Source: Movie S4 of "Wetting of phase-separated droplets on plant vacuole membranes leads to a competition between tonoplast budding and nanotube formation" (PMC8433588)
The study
The authors image living Arabidopsis thaliana embryos during seed development, when single large vacuoles are remodelled into multiple protein storage vacuoles. They ask what physical process underlies this change, combining live imaging with theory and artificial vesicles.

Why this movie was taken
It is part of the basic description of the subcompartments that appear in the vacuole lumen at later embryo stages, accumulate storage protein and are stained by neutral red. It is a confocal live-cell time series, one panel, with no drug treatment mentioned. Green is the vacuolar membrane (tonoplast), most likely labelled with GFP-TPK1; magenta is the vacuole contents, most likely stained with 20 µM neutral red (the legend does not state the labels for this movie). Field of view 8.4 x 8.4 µm (50 x 50 pixels, about 0.17 µm per pixel). 1 s of playback is 1 min of real time; the interval between the 20 frames is not stated and no clock is printed.

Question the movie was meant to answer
How do the magenta compartments inside the vacuole behave over time, in number, shape and position, and what does this suggest about their physical nature?

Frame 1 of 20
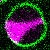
This is a single storage vacuole, about 7 µm across, in a living Arabidopsis embryo cell. Its boundary is the tonoplast, which carries the pumps and channels that set luminal pH and ion content. During seed maturation, the secretory pathway delivers storage proteins, mainly 12S globulins and 2S albumins, into this lumen, while the large vacuole is remodelled into many smaller protein storage vacuoles. Neutral red is a weak base that accumulates in acidic vacuoles, and here it also marks the protein-rich compartments. The movie asks whether these compartments behave as solids, as membrane-bound bodies or as liquid droplets that can flow, fuse and wet the membrane.

The lumen is already divided. One neutral red-rich domain lies broadly against the tonoplast on one flank and narrows into an arm that reaches the opposite side, separating two dye-poor regions in this optical plane; these may connect above or below it. No continuous tonoplast signal lines the internal boundaries, which argues against separate membrane-bound vesicles, although noise could hide a faint membrane. The extended contact with the tonoplast and the smoothly curved edge facing one dye-poor region suggest a condensed liquid wetting the membrane, but a single frame cannot exclude a gel or solid.

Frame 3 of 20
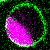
The neutral red-rich domain behaves like a liquid relaxing toward a smaller interface. Its arm bridges the lumen almost unchanged through frame 2, then by frame 3 has left the opposite tonoplast, and the two dye-poor regions have become one. The protein-rich phase now forms a single cap along one flank, with a gently curved inner edge and new contact with the tonoplast where the smaller dye-poor region had touched it. The cap covers only about 7% more of the section than the earlier domain and arm together, suggesting redistribution rather than loss of contents.

Interfacial tension probably drove this step: the thin bridge or film ruptured, or a smaller protein-rich droplet already joined to the main one by a neck finished merging with it. Either would finish within one frame interval and let the dye-poor regions coalesce. The tonoplast keeps the same outline and enclosed area, with one flank slightly flattened where the arm had met it, so neither membrane constriction nor turning of the whole vacuole in this plane is needed. Such a rapid change of shape weakens the case for a rigid solid or stiff gel, although rotation of the contents out of plane could contribute, and the rearrangement itself was not captured.

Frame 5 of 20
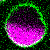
The protein-rich phase stays as a single cap and migrates along the inside of the tonoplast. Both of its contact edges advance in the same sense around the vacuole in each frame, so the neutral red-rich material takes over membrane that faced the dye-poor phase in frame 3 and gives up membrane on the original flank. The leading edge travels about 50° and the trailing edge about 20°, and the cap fills about a fifth more of this optical section while the vacuole's own outline keeps its area. The inner boundary also looks more gradual by frame 5. Both would fit a cap tilting in three dimensions, without any new protein deposition.

A wetting droplet in a nearly round vacuole can slide with little change in interfacial energy, so weak luminal flow or cytoplasmic motion, perhaps streaming, could move it. The tonoplast offers one landmark: the flattened flank beside the former arm stays where it was, and is almost straight by frames 4 and 5, although neither contact edge in this section has reached it. The cap or the whole luminal contents therefore probably moved relative to the membrane, unless neighbouring structures impose the outline. Turning of gel-like contents remains possible, so this mobility by itself does not prove fluidity.

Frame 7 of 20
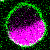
The protein-rich phase is still one cohesive droplet, and it keeps moving around the inside of the tonoplast without splitting or releasing its contents. Its neutral red-rich edge advances over membrane that faced the dye-poor lumen in frame 5, while the opposite edge retreats. The interface swings by roughly 30°, with the larger step before frame 6. The cap covers a similar area throughout, so relocation explains this better than new protein deposition or dissolution.

The boundary near the advancing edge, diffuse in frame 5, is sharper by frame 7. This supports a tilting interface over mixing of the two phases as the cause of the earlier blur. Both edges turn in the same sense by comparable amounts, as they would if the contents turned as a unit or the droplet slid along the membrane. The tonoplast does not turn with them: its straightened flank stays put as the leading edge closes in on it. That makes rotation of the whole vacuole unlikely, unless surrounding structures hold the outline in place. The persistent broad contact fits wetting, but this interval adds little evidence of internal flow.

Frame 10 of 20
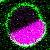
The protein-rich phase has nearly stopped turning and holds its shape as a single wetting cap. Its interface swings only slightly more by frame 8, then keeps almost the same orientation through frame 10, with no splitting, fusion or new dye-poor region. The leading contact line has come to rest on the flank where the tonoplast was already straight, and there the membrane now turns outward over the cap. Whatever moved the droplet earlier, probably cytoplasmic or luminal flow, may have weakened, or the bent membrane may hold the contact line.

The neutral red-rich phase now meets the dye-poor lumen along a sharper, nearly straight boundary. Since that boundary had already sharpened by frame 8, it probably turned more edge-on to the optical section, as the earlier tilting explanation predicts. The slight loss of cap area also fits a changed section, so it is not evidence that protein dissolved.

A stable interface with broad tonoplast contact is what two immiscible liquids near wetting equilibrium would show, but a quiescent gel could look the same. The fluid interpretation therefore still depends mainly on the earlier bridge loss.

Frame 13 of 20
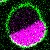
The protein-rich phase stays parked as one wetting cap, with its interface at nearly the same orientation and its area almost unchanged, so the two phases neither mix nor exchange visible material. Neutral red stays concentrated on one side of the boundary with no continuous tonoplast signal along it, which fits stable phase coexistence but could also describe a resting gel.

The tonoplast keeps its bend at the contact line on the flattened flank: the membrane facing the dye-poor lumen runs straight, at most barely hollowed, then turns outward over the cap. The bend changes little from frame 10 to frame 13. Interfacial tension pulling on the membrane where both phases meet it could hold such a kink, as in artificial vesicles partially wetted by condensates of the soybean storage protein glycinin [PMC10203268]. The droplet need not have started it, because this flank was already flattened before the cap's edge arrived in this section; contact above or below the plane, remaining deformation from the early arm, or pressure from outside could account for that. No constriction progresses here.

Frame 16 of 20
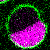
The tonoplast now bends more deeply where the two luminal phases meet it. On the flank described earlier, the nearly straight membrane becomes slightly more hollow in frame 14 and clearly so by frames 15 and 16, where it turns inward beside the dye-poor lumen and flares out over the cap. The inward bow reaches about 0.2 µm over a 3 µm stretch. The protein-rich cap neither divides nor fuses, and its neutral red-rich area and interface orientation change little, so the membrane is changing shape around a resting droplet.

The bend's alignment with the contact line favours interfacial tension pulling on the membrane, with membrane tension and bending stiffness resisting. A slack tonoplast would yield further to the same pull. The vacuole's sectional area hardly changes, so there is no clear sign of water loss. The whole vacuole drifts by roughly a quarter of a micrometre as a neighbouring vacuole comes into view on the far side, so altered outside pressure or a slightly different section could also deepen the outline.

The opposite contact shows no consistent matching deformation. A soft gel adhering to the tonoplast could still give this shape. The deformation remains local and shallow, without budding.

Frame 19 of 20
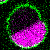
The protein-rich phase is still a single cap wetting the tonoplast, and the system barely changes through frame 19. The interface keeps its orientation, neutral red stays partitioned to one side, and no new droplet appears in the dye-poor lumen, so nothing visible here indicates growth, dissolution or further phase separation.

The bend on the flank described earlier stops deepening. The tonoplast slopes into the contact line and then turns outward over the cap, about as strongly in frame 17 as in frame 16; it looks slightly shallower by frame 19, within the measurement noise. Its repeated position where the two phases meet continues to favour interfacial tension pulling on the membrane, although outside pressure remains possible. The tonoplast signal thins there in frames 18 and 19, but the contents stay confined. Both markers are fading slowly across the vacuole, as bleaching would cause, so weak signal is likelier than rupture. The opposite contact looks a little flatter than before, without a clear matching kink.

A held bend suggests a force balance with membrane tension and stiffness rather than ongoing constriction. It does not distinguish a resting liquid from a soft gel.

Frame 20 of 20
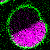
The protein-rich phase ends the movie as it has been for many frames: one cohesive cap resting on the tonoplast beside a single dye-poor lumen. The interface does not move beyond noise, and neutral red remains as strongly partitioned as before; its slight dimming is shared with the membrane marker and probably reflects bleaching. The tonoplast is again traceable down to the contact line on the bent flank, where it still slopes inward and then flares over the cap. This supports reading the earlier thinning there as weak signal rather than rupture, and a balance between interfacial tension and membrane resistance remains the likeliest cause of the held bend.

Over the whole series, the bridging domain became one cap and two dye-poor regions became one. The cap then turned along a tonoplast whose outline did not turn with it, stopped at a flank that was already flattened, and stayed there while that flank bent further inward. Cohesion, wetting and the early rearrangement together favour a liquid-like protein condensate over a rigid solid. A soft gel turning inside the vacuole is not excluded; photobleaching recovery or a filmed fusion of droplets would test it. This vacuole shows membrane deformation, but not the division into multiple storage vacuoles.

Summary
In maturing Arabidopsis embryos, storage proteins enter the vacuole through the secretory pathway and can condense into a protein-rich phase, where neutral red concentrates. Interfacial tension should then round, merge and spread this phase on the tonoplast, while membrane tension and stiffness resist deformation. The frame interval is not given, so times here are frame numbers.

In frames 1–2, one protein-rich domain bridged the lumen and separated two dye-poor regions. By frame 3 the bridge had gone, leaving one cap and one dye-poor lumen, probably because a film or neck ruptured and retracted, or because two joined droplets finished merging. In frames 3–8 the cap's interface swung through about 70°, slowing as it went, while the tonoplast's outline kept its orientation; the cap or the luminal contents therefore probably moved relative to the membrane. From frame 8 to 20 the cap stayed in place, without splitting, dissolving or visibly growing. Its leading contact line stopped on a flank that was slightly flattened from the start and nearly straight by frames 4–5. This flank was barely hollowed in frames 10–13, then bent inward by about 0.2 µm in frames 15–18. The lasting bend suggests a balance of forces between droplet and membrane. The vacuole did not divide.

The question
The movie answers this partly. In this optical section the number of protein-rich compartments stays at one throughout. Its shape changes from a bridge to a cap in frames 1–3, its position shifts in frames 3–8, and both are nearly stable in frames 8–20. Broad tonoplast contact, a smooth interface without continuous membrane signal, and rapid rearrangement favour a liquid-like condensate that wets the membrane, over a rigid solid or membrane-bound vesicle. The constant size and orientation of the vacuole outline argue against whole-vacuole rotation or a large focal shift. The evidence for flow still rests mainly on frames 2–3, where gel-like contents turning out of plane could look similar. The authors' legend calls the event coalescence, but two separate protein-rich droplets are never seen to fuse here. Another movie of the study (S3) does show several droplets condensing from a uniform lumen and merging into a larger cap, which supports the liquid reading.

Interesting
1. The tonoplast bends clearly at only one contact line; the opposite one merely flattens a little in frames 17–20. Local differences in adhesion or cytoskeletal support, outside pressure or an oblique section could explain this. In the study's 1,6-hexanediol movies (S5, S6), sharp bends beside droplets smooth out as the droplets dissolve, so droplet tension can hold such bends. Confidence in the bend is high, in its cause here moderate to low. Three-dimensional imaging with a cytoplasmic or actin marker would test it.

2. The vacuole's waist narrows from about 6.4 to 5.8 µm over the movie, while its sectional area falls by only about 2%. Slight water loss could supply the spare membrane that bending needs, but the nearly constant area gives little sign of it, and a small change of shape or section would suffice. Confidence in the narrowing is moderate, in water loss low. Volume measurements from z-stacks, with mild osmotic shifts, would test whether deflation deepens the bend.

3. The flattened flank precedes the cap, and the cap stops there. It lies where the early arm touched the tonoplast, it straightens in frames 4–5 while the contact line in this section is still 40–60° away, and it deepens only after the cap has parked. The arm may have left a deformation that later pinned the contact line, the droplet may already have touched this flank out of plane, or outside pressure may have shaped it. Confidence in the order is moderate, in a causal link low. Tracking tonoplast landmarks in three dimensions in many vacuoles, with and without actin inhibition, would separate these.

